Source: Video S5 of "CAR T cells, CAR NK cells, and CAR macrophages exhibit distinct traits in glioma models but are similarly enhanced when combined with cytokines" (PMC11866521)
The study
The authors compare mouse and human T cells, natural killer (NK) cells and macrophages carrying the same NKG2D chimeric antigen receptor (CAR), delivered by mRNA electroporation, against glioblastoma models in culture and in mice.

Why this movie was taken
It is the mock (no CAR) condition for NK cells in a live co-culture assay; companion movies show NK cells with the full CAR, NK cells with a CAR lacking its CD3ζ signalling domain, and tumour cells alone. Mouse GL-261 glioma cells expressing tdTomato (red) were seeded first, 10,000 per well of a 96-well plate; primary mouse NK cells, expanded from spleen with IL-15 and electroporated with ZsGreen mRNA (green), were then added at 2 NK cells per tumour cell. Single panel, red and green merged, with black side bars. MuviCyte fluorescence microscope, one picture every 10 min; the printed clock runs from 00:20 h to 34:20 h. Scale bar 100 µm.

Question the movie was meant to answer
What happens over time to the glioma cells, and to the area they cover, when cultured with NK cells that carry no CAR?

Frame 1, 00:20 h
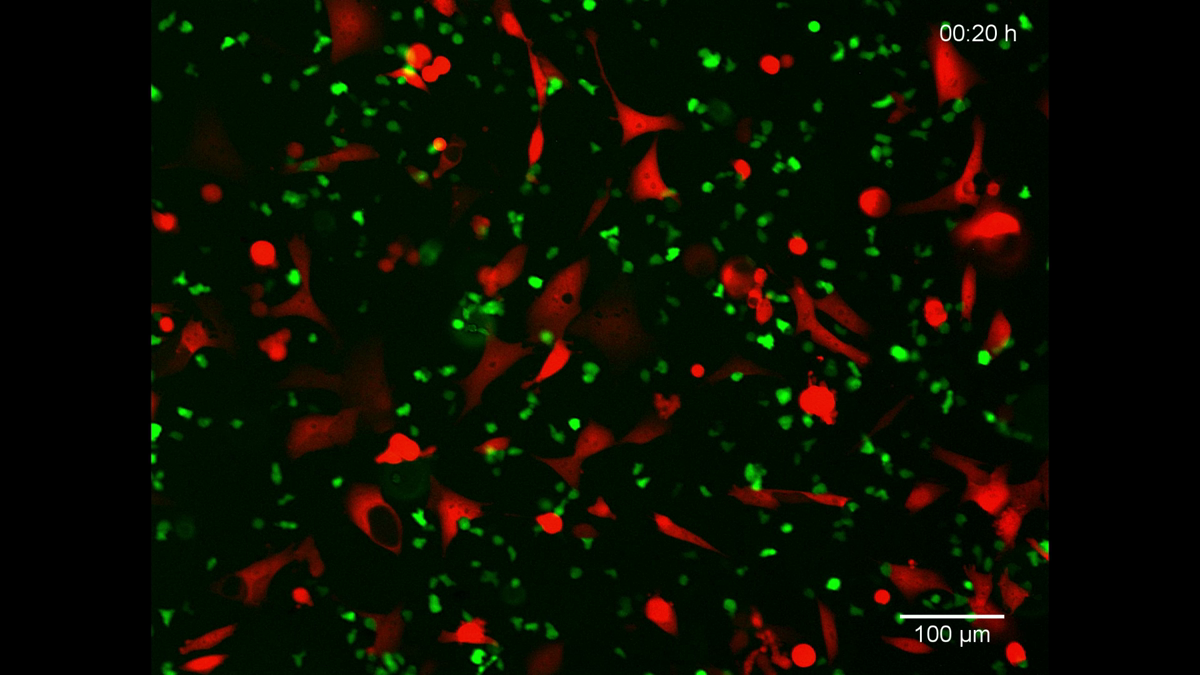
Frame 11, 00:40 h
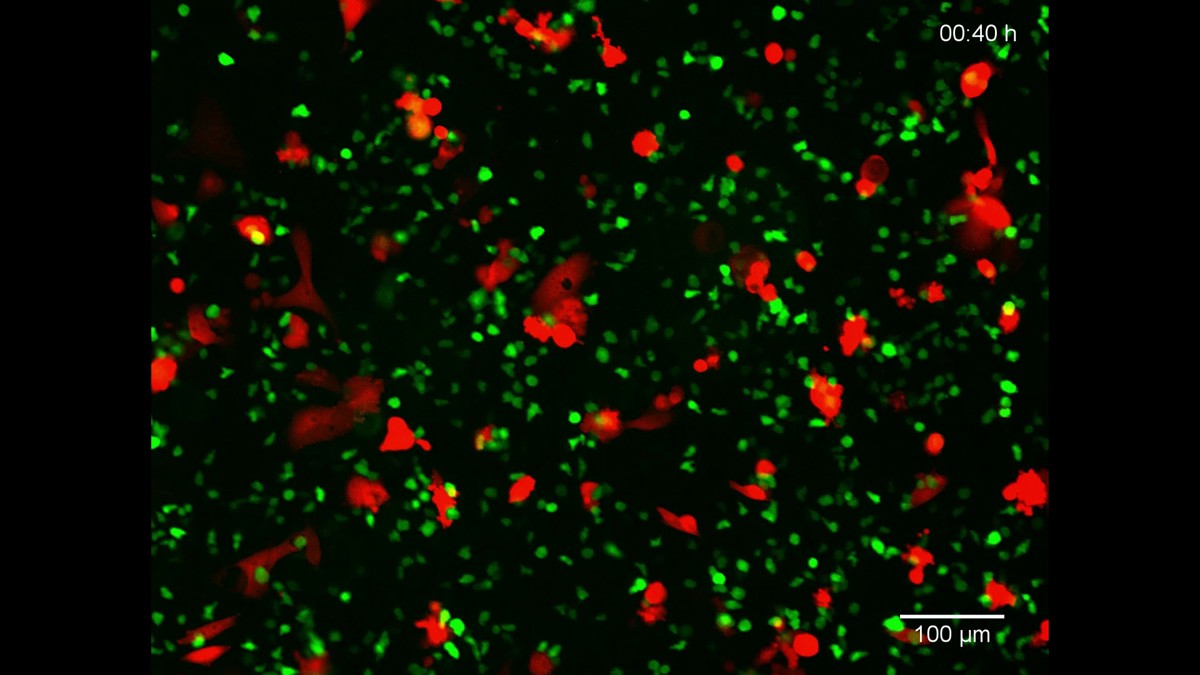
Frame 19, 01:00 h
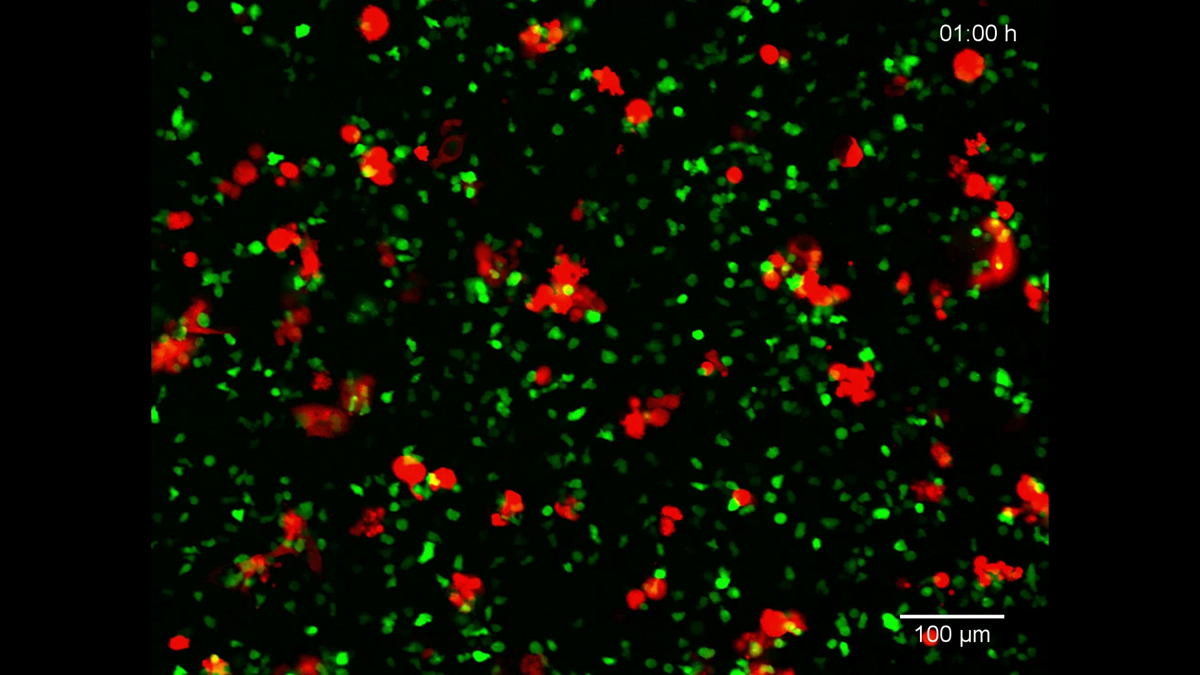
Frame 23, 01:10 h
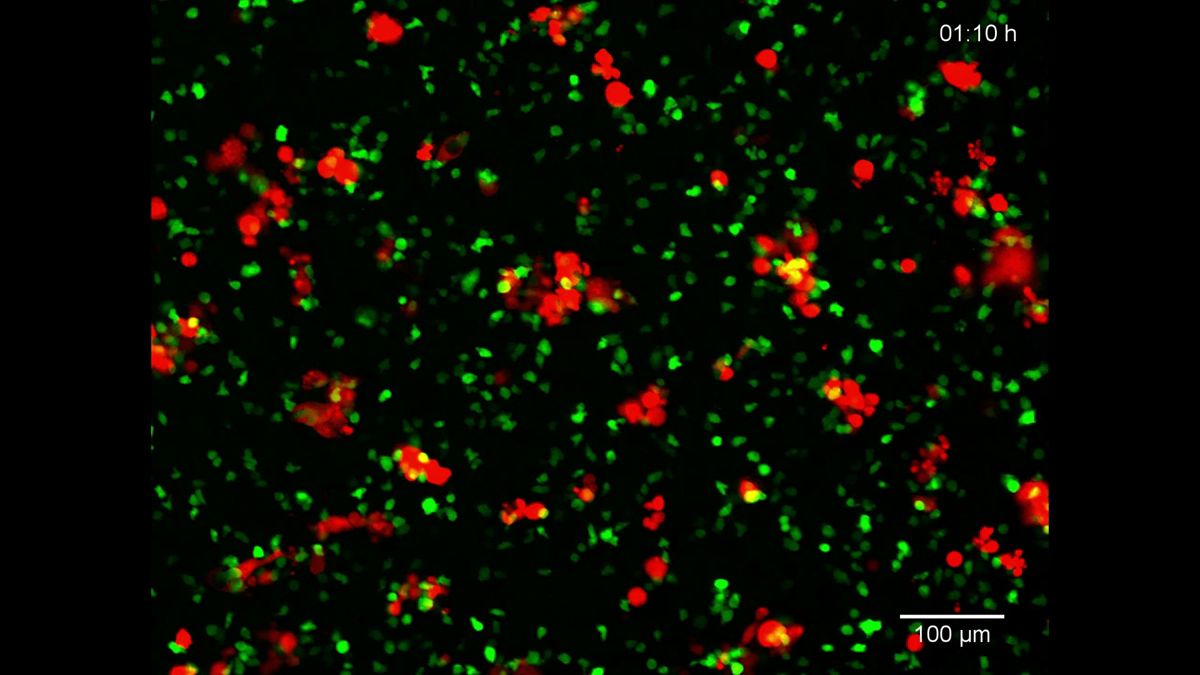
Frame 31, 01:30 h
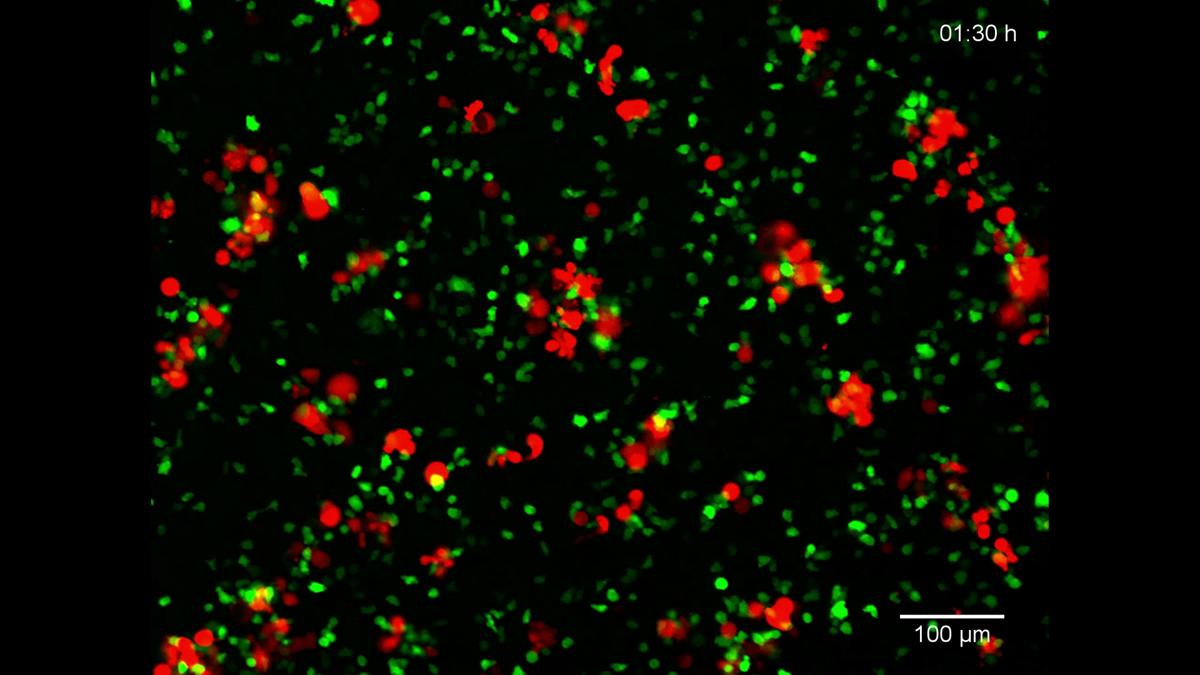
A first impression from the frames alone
Near-synchronous, field-wide detachment of glioma cells, faster and more uniform than separate NK hits would predict. Frames: spread spindles and polygons at 00:20 h are mostly blebbed or lobed by 01:00 h, and almost none are spread by 01:30 h, while most bodies keep bright tdTomato. NK cells are still accumulating in the focal plane at 00:20 to 00:40 h, and the density of NK cells touching each target is very uneven, yet nearly every target collapses. Notes: the tumour-alone companion stays spread, and the wells with full or signalling-deficient CAR NK cells collapse over a similar time course. Knowledge: contact killing by NK cells is usually staggered by search time. Inference: besides dense, primed contact killing, a diffusible agent could detach the cells together, such as secreted granzymes acting on matrix or adhesion proteins, death ligands, or protease, EDTA or electroporation-medium carry-over added with the NK cells. All NK wells would share this, so it could mask any CAR benefit.

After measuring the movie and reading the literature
Fast glioma collapse is linked to NK touch
In one field all 48 glioma cells followed lost their spread shape within 80 minutes, one after another rather than together, and across three natural killer cell movies a cell being touched was more likely to collapse in the next picture, so crowded contact killing is the likeliest cause, although a dissolved helper was not ruled out.

What could not be tested comes first: no conditioned-medium, transwell, vehicle-only or perforin-deficient arm was found in the paper text read, so the cause of detachment is inferred.

The first reader saw glioma cells lose their spread shape across the field within about an hour and suspected a dissolved agent, because separate NK hits should be staggered. The collapse is real: 48 of 48 followed cells were scored as collapsed by 01:40 h, and mean footprint retention fell from 0.91 to 0.24 in 50 minutes. It repeats with both other NK preparations, while tumour cells alone or with mock T cells stay spread and grow.

'Synchronous' does not hold. Collapse counts decay like independent random events (21, 9, 5, 5, 3, 1, 3, 1 per 10 minutes), and neighbours differ by 10 to 40 minutes. Long search times should not be expected here: a cell outline placed at random is touched by NK cells 52% of the time in the first picture, and 96% have been touched by 00:50 h.

Does touch matter? Over three NK movies (147 cells, 145 collapses) a touched cell had 3.6-fold higher odds of collapsing in the next picture (95% 2.3 to 5.6), while mirrored NK masks gave about 1.0 and mock T cells a non-significant 1.6. Collapse is blebbing, often with NK cells attached.

Four results weigh against a pure contact account. The share of cells touched before collapse is no higher than with mirrored masks, so that count is no evidence. Untouched cells collapsed in 26 of 188 cell-steps, against 13 of 188 beside mock T cells. In the main movie alone the effect vanishes statistically once the first step is left out (1.58, z 0.74; pooled still 2.4, z 3.2). Collapse speed did not follow NK count between wells. Contacts missed by 10-minute, single-plane imaging could explain the first three, but this is unproven.

Electroporation-medium carry-over is unlikely, because T cells had the same pulses and medium without effect. A few spread glioma cells at 17 to 28 h in the other NK wells fit poorly with a lasting agent.

The paper already reports fast, CAR-independent NK killing and plots it every two hours (Fig 1H); Fig S2G shows it falls with fewer NK cells. Blebbing after NK contact is known in human cells (PMC5216932; PMC8323222). What is left is timing detail, and a modest open question about untouched cells.

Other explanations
1) NK-specific soluble or short-range factor (granzyme, shed death ligand, particles): as main cause predicts little contact dependence within a field; the pooled OR of 3.6 argues against it. For it: untouched cells collapse at 14% per step against 7% beside mock T cells. About 12% as main cause; about 25% as contributor.
2) Carry-over of electroporation medium: T cells had the same pulse settings and medium handling, yet mock T wells stay spread and grow (Fig 1G). About 3%. NK culture medium itself is not controlled and falls under rival 1.
3) Protease/EDTA carry-over: none described for the NK cells in the text read; blebbing is not smooth rounding. About 2%.
4) Phototoxicity, focus or stage artefact: tumour-only and mock T fields imaged alike stay spread. About 1%. The 6-9 px first-step stage jump in the NK movies was corrected, but residual error may inflate the first step.
5) Crowding or occlusion giving a false contact effect: mock T OR 1.64, z 1.58, so part of the effect could be this.

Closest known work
Nearest opened: PMC11866521 (source): same movies, already reports fast CAR-independent NK killing; does not time individual cells or analyse contact.
PMC5216932 (opened by passages): human NK cells on adherent U-2 OS at 2:1; death scored by blebbing/rounding then lysis; granule killing follows a single sustained 10-20 min contact, FasL killing several short contacts; about 16 contacts per hour per target in high IL-2. Same: blebbing after contact, frequent contacts. Differs: human cells, another target, slower primary NK killing.
PMC8323222 (opened by passages): IL-2 primary human NK cells; target actin collapses within about 2 min of synapse formation, large blebs. Differs: epithelial targets, reporters.
Abstract openings only: PMC1828617 (serial killing); PMC7519227 (NK attack particles).
Left as new: only the measured first-hour timing and contact odds for these mouse cells; no new phenomenon.

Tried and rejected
Counts of cells 'touched by the collapse picture' (45/48, 37/50, 37/47) were first taken as support and are withdrawn: mirrored masks give the same. First segmentation script returned nothing, rewritten. A fixed green threshold gave CAR-movie OR 0.8-2.1, mostly not significant; the adaptive threshold used instead was chosen after seeing that, with mirrored-mask nulls and 12 threshold pairs as guard. NK density across wells was not usable as a dose test: in-focus counts 490, 260, 224 but median collapse steps 2, 2.5, 2, so collapse speed did not track NK count between wells, which also goes mildly against a simple encounter-limited picture. Red area was rejected as a spread measure: 0.078 to 0.064 while cells collapse.

